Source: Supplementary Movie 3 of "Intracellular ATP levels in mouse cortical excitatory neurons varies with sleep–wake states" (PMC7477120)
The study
The authors record ATP inside cortical excitatory neurons of living mice with a genetically encoded FRET sensor, using fibre photometry and wide-field imaging, while EEG and EMG recordings are used to score wake, non-REM sleep and REM sleep.

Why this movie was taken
It is a representative wide-field recording of the cortical surface of one head-fixed Thy1-ATeam mouse as it passes from non-REM to REM sleep. Pyramidal neurons express the ATP sensor ATeam; the signal is the yellow/cyan fluorescence ratio, which rises with ATP. It is shown in false colour, with no colour key in the frames. The exposed skull was sealed with a clear UV-cured gel and imaged from above. Single panel; no clock, state label or orientation label is visible, and the moment of transition is not marked. Images were acquired at 1 Hz; playback speed is not stated. The scale bar is given as 1 cm, but this does not fit the stated 12 x 9 mm field, so treat it with caution.

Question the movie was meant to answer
Does the neuronal ATP signal change across this sleep transition, and if so, where and how uniformly over the cortex?

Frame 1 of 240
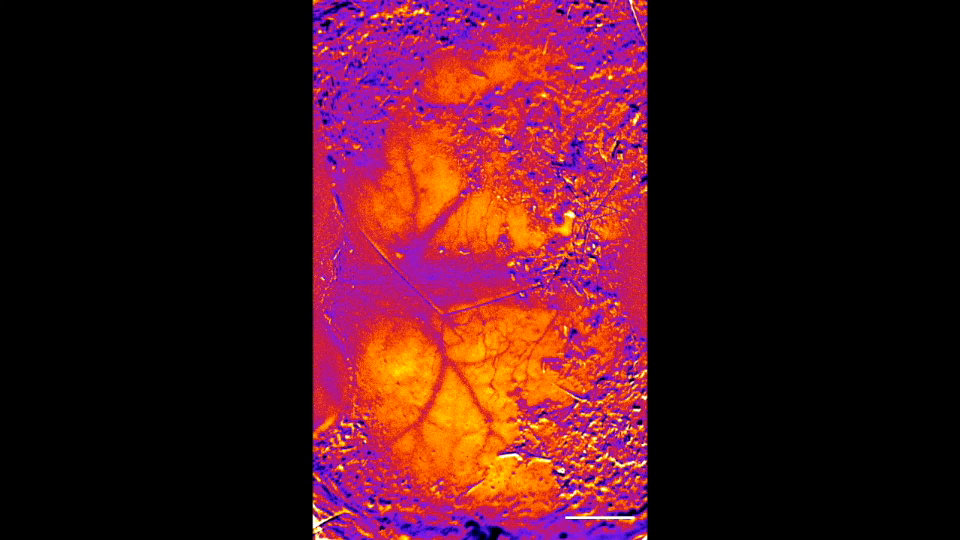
Pyramidal neurons across the dorsal cortex are reporting their cytosolic ATP through ATeam, whose ATP-binding domain folds and brings its two fluorophores together, raising the yellow/cyan ratio. The level reflects a balance: mitochondria and glycolysis make ATP from blood-borne glucose and oxygen, while the Na+/K+ pump, driven by spikes and synaptic currents, consumes much of it. In other work, neurons in non-REM sleep alternate between firing and silence, whereas REM brings sustained cortical activation and, in mice, a large rise in cortical blood flow. Demand and supply may therefore both shift at this transition, and the movie asks which way the balance moves and whether all areas move together.

Cortex shows most clearly as two vascularised expanses, probably the two hemispheres, since their large veins converge on the low-ratio band between them, probably the midline with its venous sinus. Vessels stand out at lower ratio because they lack sensor and their haemoglobin absorbs light. The animal is presumably in non-REM sleep, though nothing in the frame shows this. The ratio is broadly similar across the clear cortex and somewhat higher in parts of one expanse, but without calibration this need not mean more ATP: expression, bone and blood also shape it. The mottled surround is probably bone and sealant, so this frame serves as each region's own baseline.

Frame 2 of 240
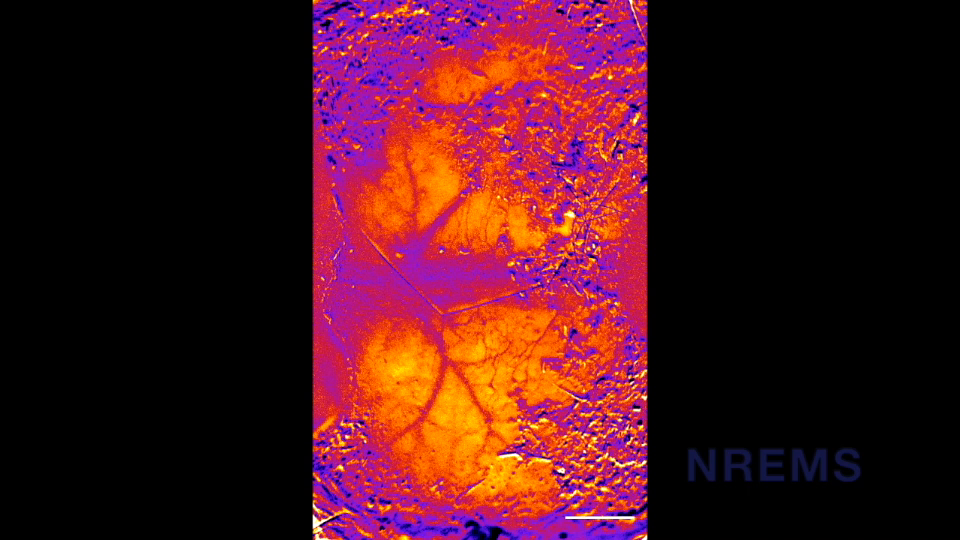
The mouse is in non-REM sleep: a fading-in "NREMS" label, presumably from the authors' EEG/EMG scoring, now supports what the first note could only presume. Within that state the pyramidal neurons hold their ATP steady, as the ATeam ratio shows no visible change in either hemisphere, along the vessels or over the probable midline sinus.

Steadiness over one frame step is expected. In other work, non-REM neurons alternate between firing and silence about once a second or slower, but phosphocreatine, through creatine kinase, can refill ATP quickly. Each pixel also pools many neurons, and sampling at 1 Hz would blur such cycles, so brief or unsynchronised dips in single cells could go unseen. The previous frame and this one therefore serve as a non-REM baseline, and the patchy differences between regions remain uncalibrated.

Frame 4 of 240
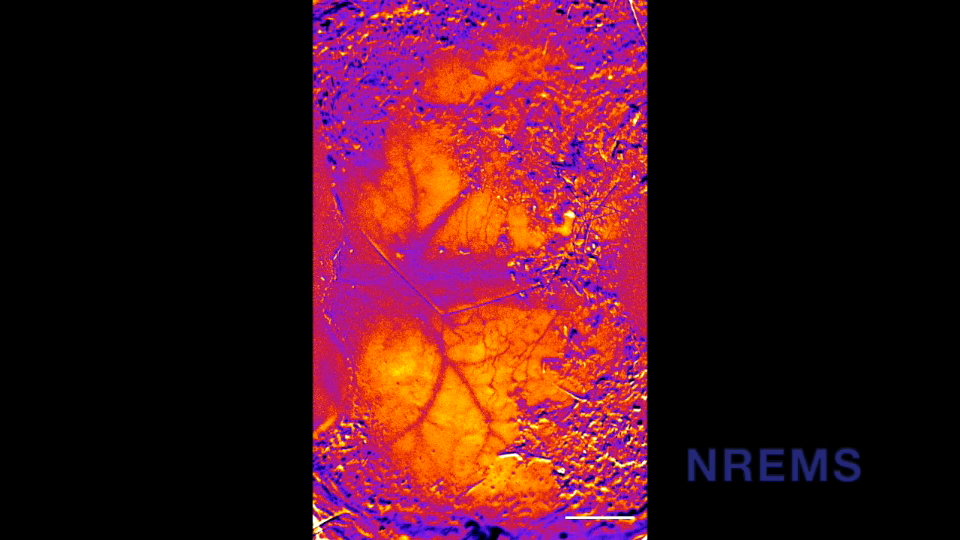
The pyramidal neurons keep ATP production and use in balance as the mouse stays in non-REM sleep: the ATeam ratio shows no sustained rise or fall in either hemisphere, and the lower-ratio vessels and probable midline sinus keep the same contrast. The "NREMS" label is only fading in further, so its strengthening should not be read as deepening sleep.

The slight regional flicker is no larger than the variation from one frame to the next and does not travel across the cortex, so it gives no sign of an area running short of ATP or gaining it. The steadiness extends the non-REM baseline but still covers too few frames to reveal slow drift. It also cannot separate low turnover from fast, well-matched turnover, because ATeam reports the amount of ATP present, not the rate at which it is made and spent.

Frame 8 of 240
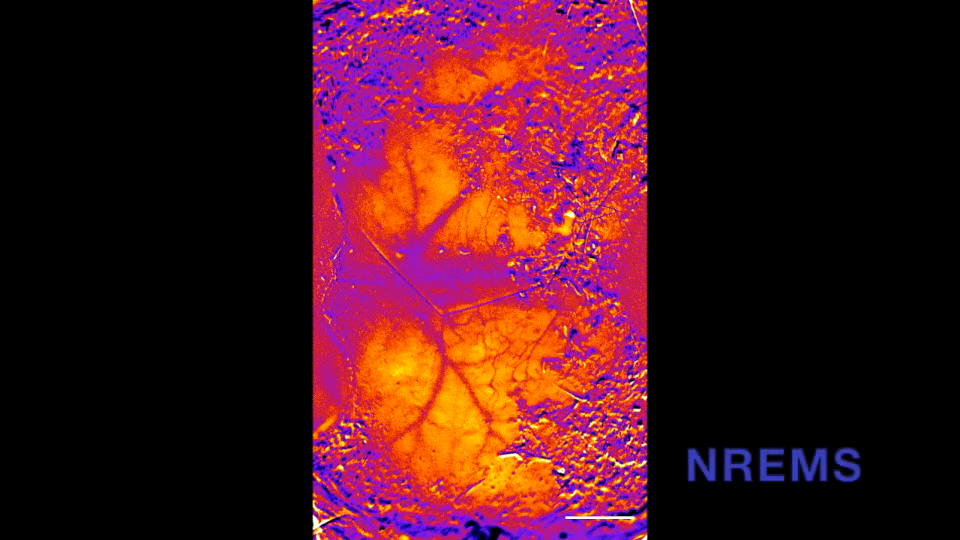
Cortical pyramidal neurons still hold their ATP level through this stretch of non-REM sleep: the ATeam ratio neither rises nor falls in either hemisphere beyond the flicker between frames, and the label is only finishing its fade-in.

The blood supply also shows no sign of the coming transition, since the surface vessels and the probable midline sinus keep the same visible width and contrast. In other work, REM sleep in mice dilates cortical vessels and raises blood volume. That matters here because haemoglobin absorbs the sensor's two emission bands unequally, so a surge of blood could shift the ratio without any change in ATP. With both vessels and ratio steady, the baseline looks free of any large blood-volume shift, although small changes in vessel diameter would be missed at this resolution.

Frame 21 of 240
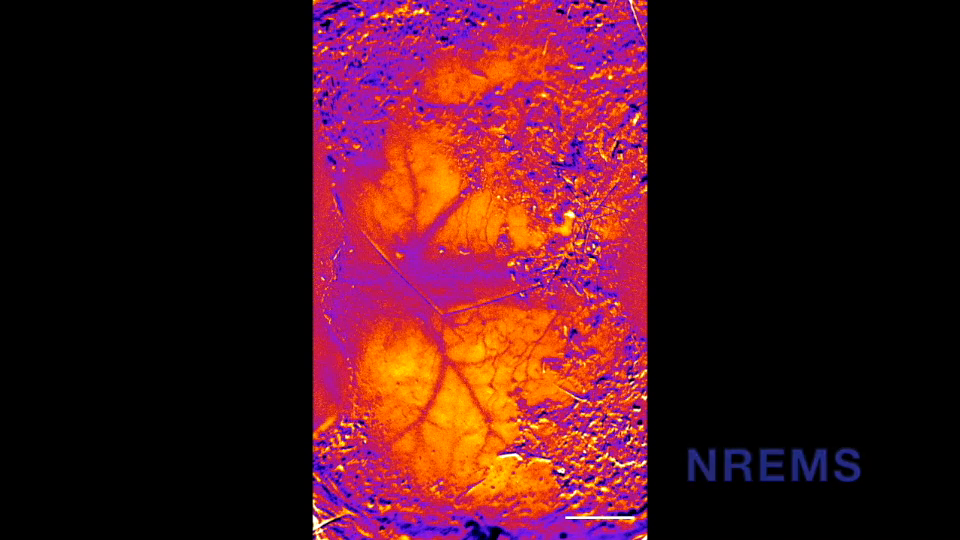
Cortical pyramidal neurons keep ATP production and use matched on average through this stretch of non-REM sleep, but the balance wavers slowly. The ATeam ratio in both hemispheres dips around frames 11-14 and climbs back by frame 21, a swing of about two of 256 display steps, larger than the frame-to-frame flicker, with no net fall. The surface vessels and probable midline sinus keep their width. The "NREMS" label reached full strength and is now fading out. With no REM label in its place, that fade alone does not mark the transition, and it may simply be how the authors animated the caption.

In other work, mice in non-REM sleep show slow swings in noradrenaline and spindle activity at about 0.02 Hz (PMC13524380), and slow, large oscillations in arteriole diameter (PMC9941497). The dip could be a small neuronal counterpart of such a rhythm. However, parts of the mottled surround dip and recover with the cortex, so a shared blood or optical change could produce it as easily as ATP. One swing is too short to show a rhythm. If the transition has begun in the EEG, it has not yet lowered the neurons' ATP signal.

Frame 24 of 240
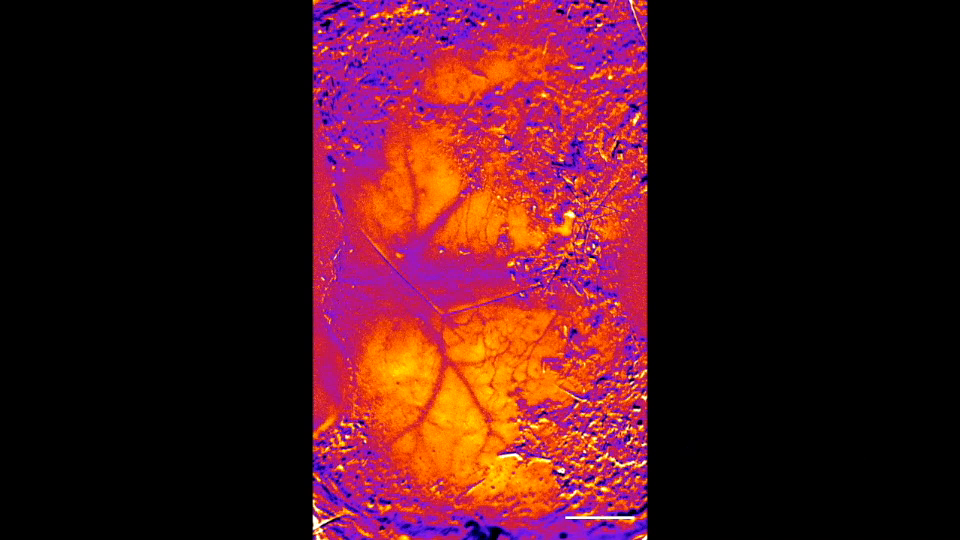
Pyramidal neurons in both hemispheres keep their ATP at the baseline level: the ATeam ratio changes by no more than frame-to-frame flicker, and the vessels and probable midline sinus keep their contrast. The "NREMS" label has now faded out completely with nothing replacing it, so the sleep state can no longer be read from the frame. The mouse may still be in non-REM sleep, or may be approaching the transition.

An unchanged ratio cannot settle which. ATP follows the running difference between production and use, and the creatine kinase reserve can absorb a brief mismatch, so a change in firing need not move ATP at once. If the neurons' ATP does shift at REM onset, it could plausibly lag the EEG by seconds or more. What this interval does show is that the label's disappearance is not accompanied by any abrupt change in ATP signal or visible blood supply.

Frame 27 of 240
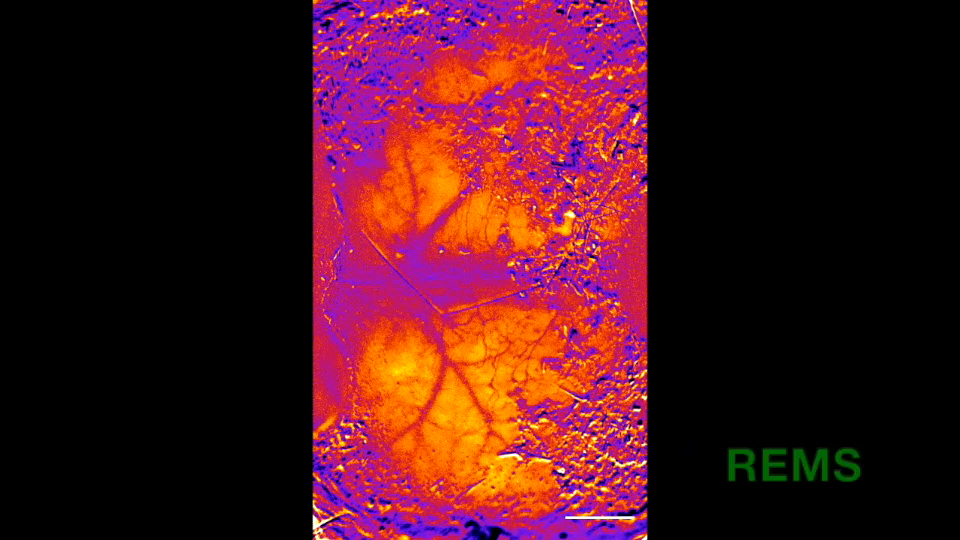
The mouse has now passed from non-REM into REM sleep, since a "REMS" label is fading in. The earlier fade of "NREMS" therefore looks like part of this caption change, although the gap between the labels leaves the exact moment of the switch uncertain.

Cortical pyramidal neurons may be starting to lose ATP as the state changes. The ATeam ratio steps down over successive frames in both hemispheres and the separate lateral patch, by about two of 256 display steps. That is more than frame-to-frame flicker, but the level is still inside the range seen in non-REM sleep, so it is not yet a proven fall. The surface vessels keep their width.

In other work, REM onset brings cholinergic activation of cortex while noradrenergic and serotonergic neurons fall nearly silent. Sustained firing and synaptic input would load the Na+/K+ pump, while rising blood flow would increase supply. Serotonergic drive itself raises ATP in cortical neurons (PMC9881222), so its loss could also lower synthesis. A continued, same-direction change in both hemispheres would be the sign to look for.

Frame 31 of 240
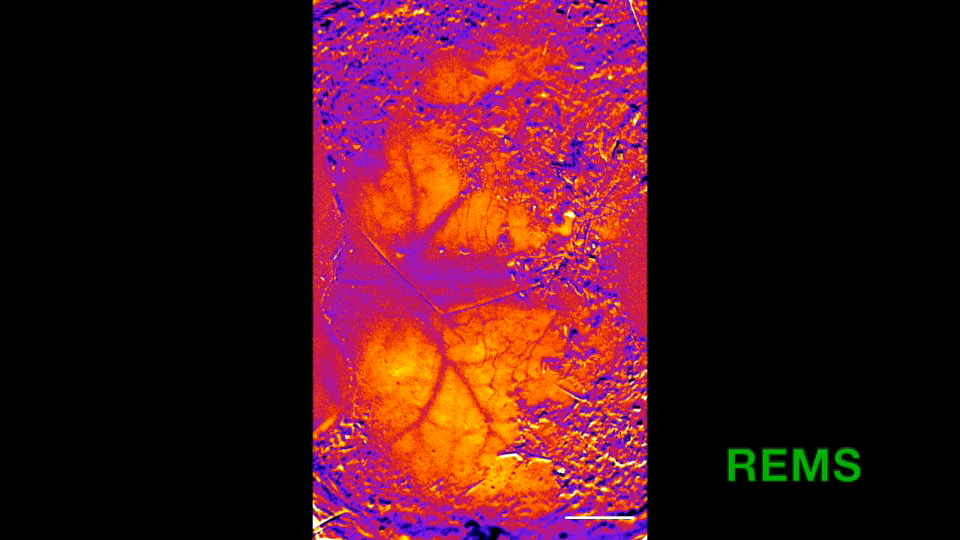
Cortical pyramidal neurons continue to lose a little ATP as labelled REM sleep begins, with use now outpacing production. The ATeam ratio ends about two to three of 256 display steps below its non-REM mean in both hemispheres, just under the lowest values seen before the caption changed, and the lateral patch shifts the same way. The probable midline sinus and the mottled surround barely change, so the fall belongs to the sensor-bearing cortex and is not a dimming of the whole field. The "REMS" label is still fading in, so its strengthening says nothing about the depth of REM sleep.

The large veins keep their width. That does not exclude more blood, since in other work REM sleep dilates arterioles over tens of seconds (PMC7758068), and arterioles are hard to see here. The simplest reading is that early REM activity loads the Na+/K+ pump slightly beyond what creatine kinase and mitochondria restore at once. A slower supply of fuel to neurons would give the same sign.

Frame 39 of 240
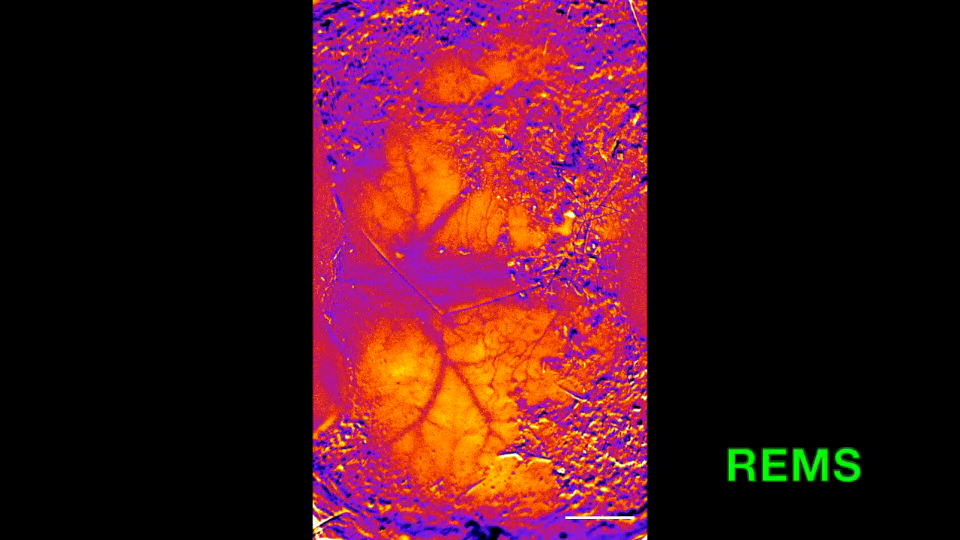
Pyramidal neurons first hold their slightly lowered ATP, then begin to lose more. The ATeam ratio stays about two to three display steps below its non-REM mean for several frames, then turns down again in both hemispheres at frames 38-39, ending about four steps below. The lateral patch follows. The "REMS" label reaches full strength in this interval, which only completes the caption's animation.

The short plateau suggests that production briefly kept pace with the first rise in demand, perhaps with phosphocreatine refilling ATP through creatine kinase. The renewed fall would follow if that reserve was being drawn down or if activity rose further; the ratio cannot say which.

The large veins keep their width, so gross venous dilation does not explain the change. Brain ATP turns over within seconds to tens of seconds in other work, so even a small mismatch can lower the level at this speed.

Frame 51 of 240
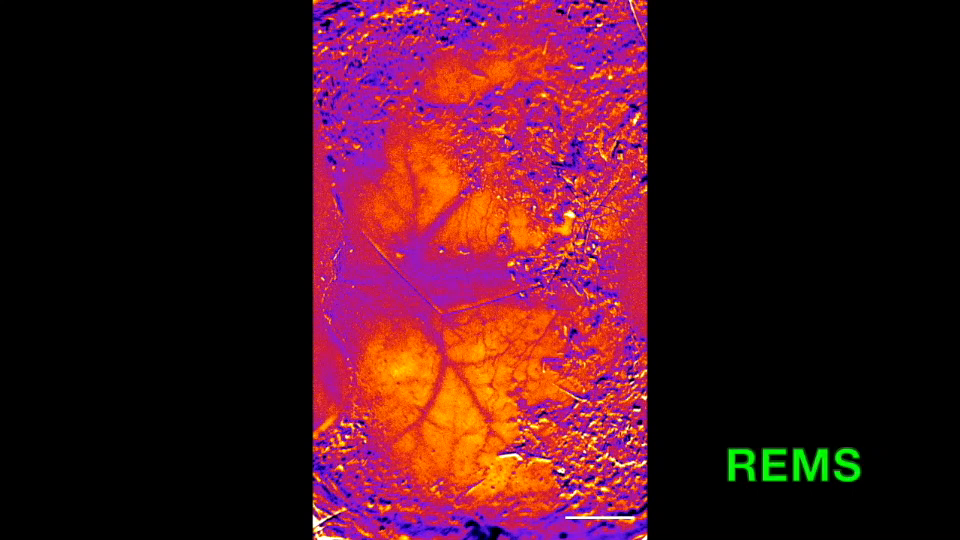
Pyramidal neurons across the cortex now lose ATP together: use clearly outruns production as REM sleep takes hold. The ATeam ratio falls steeply to about frame 47 and then levels off, some nine of 256 display steps below its non-REM mean in both hemispheres, far outside the non-REM scatter. The fall is equally large on the two sides and smaller, about five to six steps, in the separate lateral patch. Nearly every area passes the midpoint of this steep phase within a frame or two of frame 42, so no front travels across the cortex and no single vessel's territory leads.

Such unison favours a cortex-wide drive, such as REM activation loading the Na+/K+ pump or a brain-wide drop in monoamines that support neuronal synthesis. In other work with the same mouse line, neuronal ATP also falls at REM onset although blood volume rises (PMC13408869), so a shortage of blood is an unlikely cause.

The large veins keep their width and lose some contrast only because the cortex beside them dims. The probable midline sinus and the nearby surround dim by one to two steps, and the outer surround hardly at all, so a general optical change explains little of it. Neuronal acidification remains possible.

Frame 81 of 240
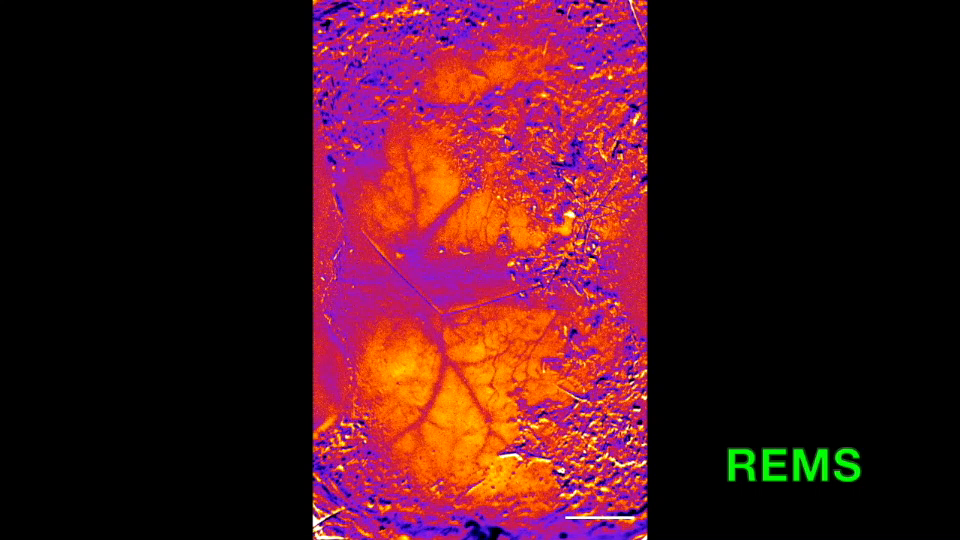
Pyramidal neurons hold their ATP near the lower level reached in early REM sleep, with production again roughly matching use. The ATeam ratio in both hemispheres bottoms about ten to eleven display steps below its non-REM mean near frame 62, then shows two brief partial rises, around frames 67 and 79, and ends about seven steps below. The hemispheres and the lateral patch make these swings together, and none comes close to the non-REM level.

A floor of this kind makes sense: as ATP drops, rising ADP stimulates respiration, so synthesis can catch up with a busy Na+/K+ pump without restoring the original level. The brief rises could be moments of lighter synaptic demand or of better supply.

The large veins do not widen, and the fine vessel branches keep the same contrast throughout. The probable midline sinus, which lacks sensor, follows the swings by less than a step to about a step, so scattered neuronal light or a shared blood change contributes a small part.

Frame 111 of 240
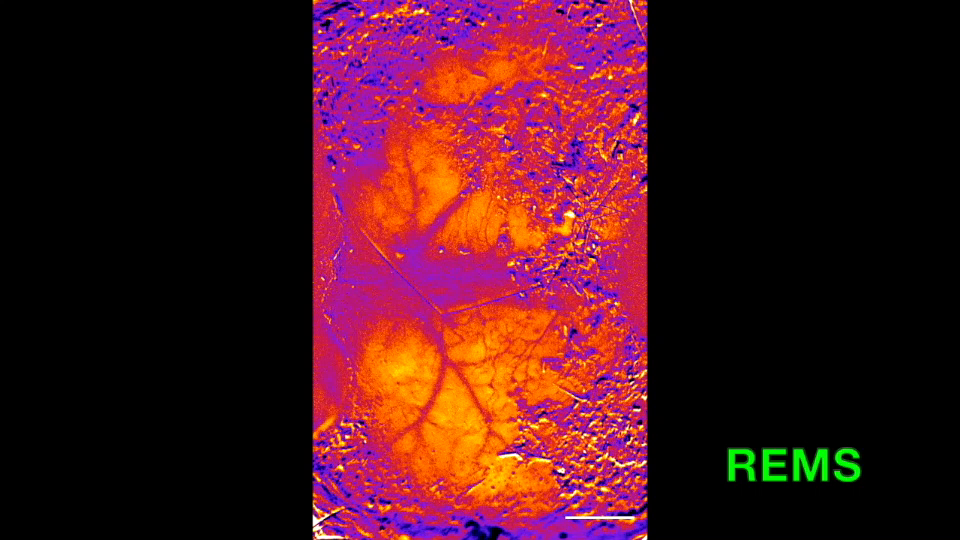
Pyramidal neurons regain part of their lost ATP while the label still reads REM sleep. The ATeam ratio first slips back to its floor, about nine display steps below the non-REM mean around frames 86-95, then climbs from about frame 97 to the end of the interval. By then both hemispheres have recovered roughly half of the fall, and the lateral patch somewhat more. Almost all of the clear cortex rises, without one area leading.

Production therefore outpaces use for a time. Synaptic demand may have eased, since REM sleep alternates between quieter and more active spells in other work, or blood-borne supply may have caught up: a vasodilator raises the neuronal ATP signal in mice of the same line (PMC13408869). The ratio alone cannot separate these.

The large veins keep their width. The mottled surround and probable midline sinus rise as well, back to about their own starting values, so part of the swing may be optical. The cortex moves by several times as many steps and still stays below its non-REM level.

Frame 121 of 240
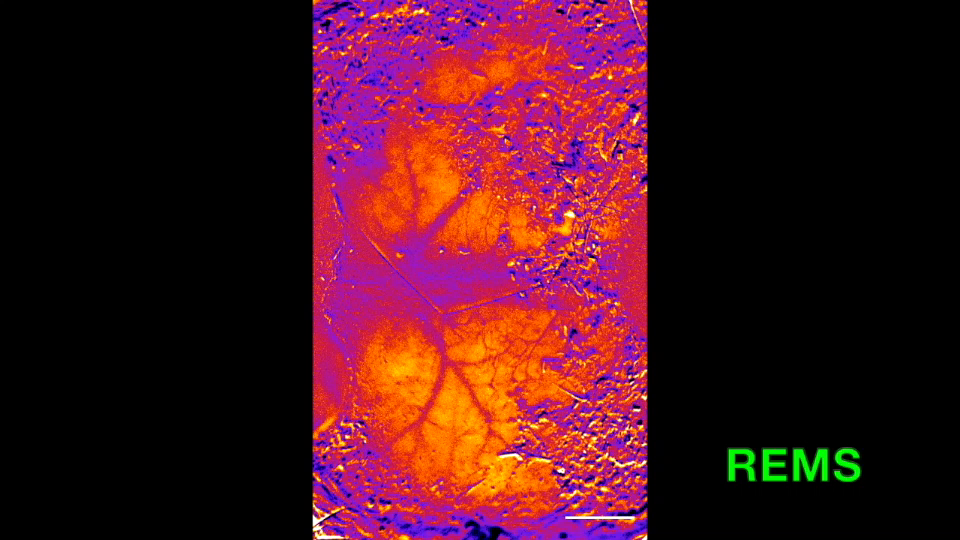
Pyramidal neurons lose the ATP they had just regained, as use again outpaces production in continuing REM sleep. From about frame 112 the ATeam ratio falls within some ten frames, from four to five display steps below the non-REM mean to eight or nine. This brings both hemispheres back to about the floor of early REM sleep, and the lateral patch falls with them. The partial recovery in my last note was therefore a passing swing.

The drop affects the two hemispheres by similar amounts, spreads from no single area and follows no single vessel's territory. That favours a brain-wide drive, probably renewed synaptic activity loading the Na+/K+ pump across cortex, over a local supply failure. Because blood volume rises in REM sleep in other work, ATP could fall even with ample supply if demand climbs faster.

The large veins do not widen. The surround also dims by one to two steps, so scattered neuronal light or blood absorption may contribute to the smaller part of the change.

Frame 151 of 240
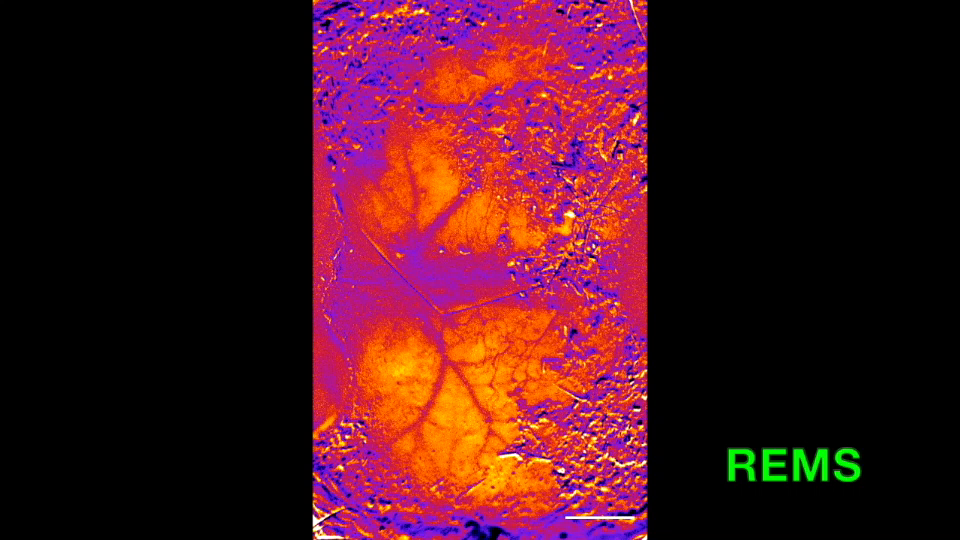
Pyramidal neurons stay near the low ATP level of REM sleep, with production roughly matching use. The ATeam ratio sits at its floor until about frame 130, rises by about three display steps near frame 136, gives part of that back, and ends about two steps above the start of the interval, still six to seven below the non-REM mean. Both hemispheres do this together, and the lateral patch follows more weakly.

If the low level is metabolic, it makes sense as a balance: as ATP drops, rising ADP stimulates mitochondrial respiration, so synthesis can catch up with a still-active Na+/K+ pump without restoring the original level. A steady state at lower ATP would not mean that neurons are running short of energy.

The large veins keep their width, giving no sign of major venous dilation, though a rise in tissue blood volume could still hold the ratio down.

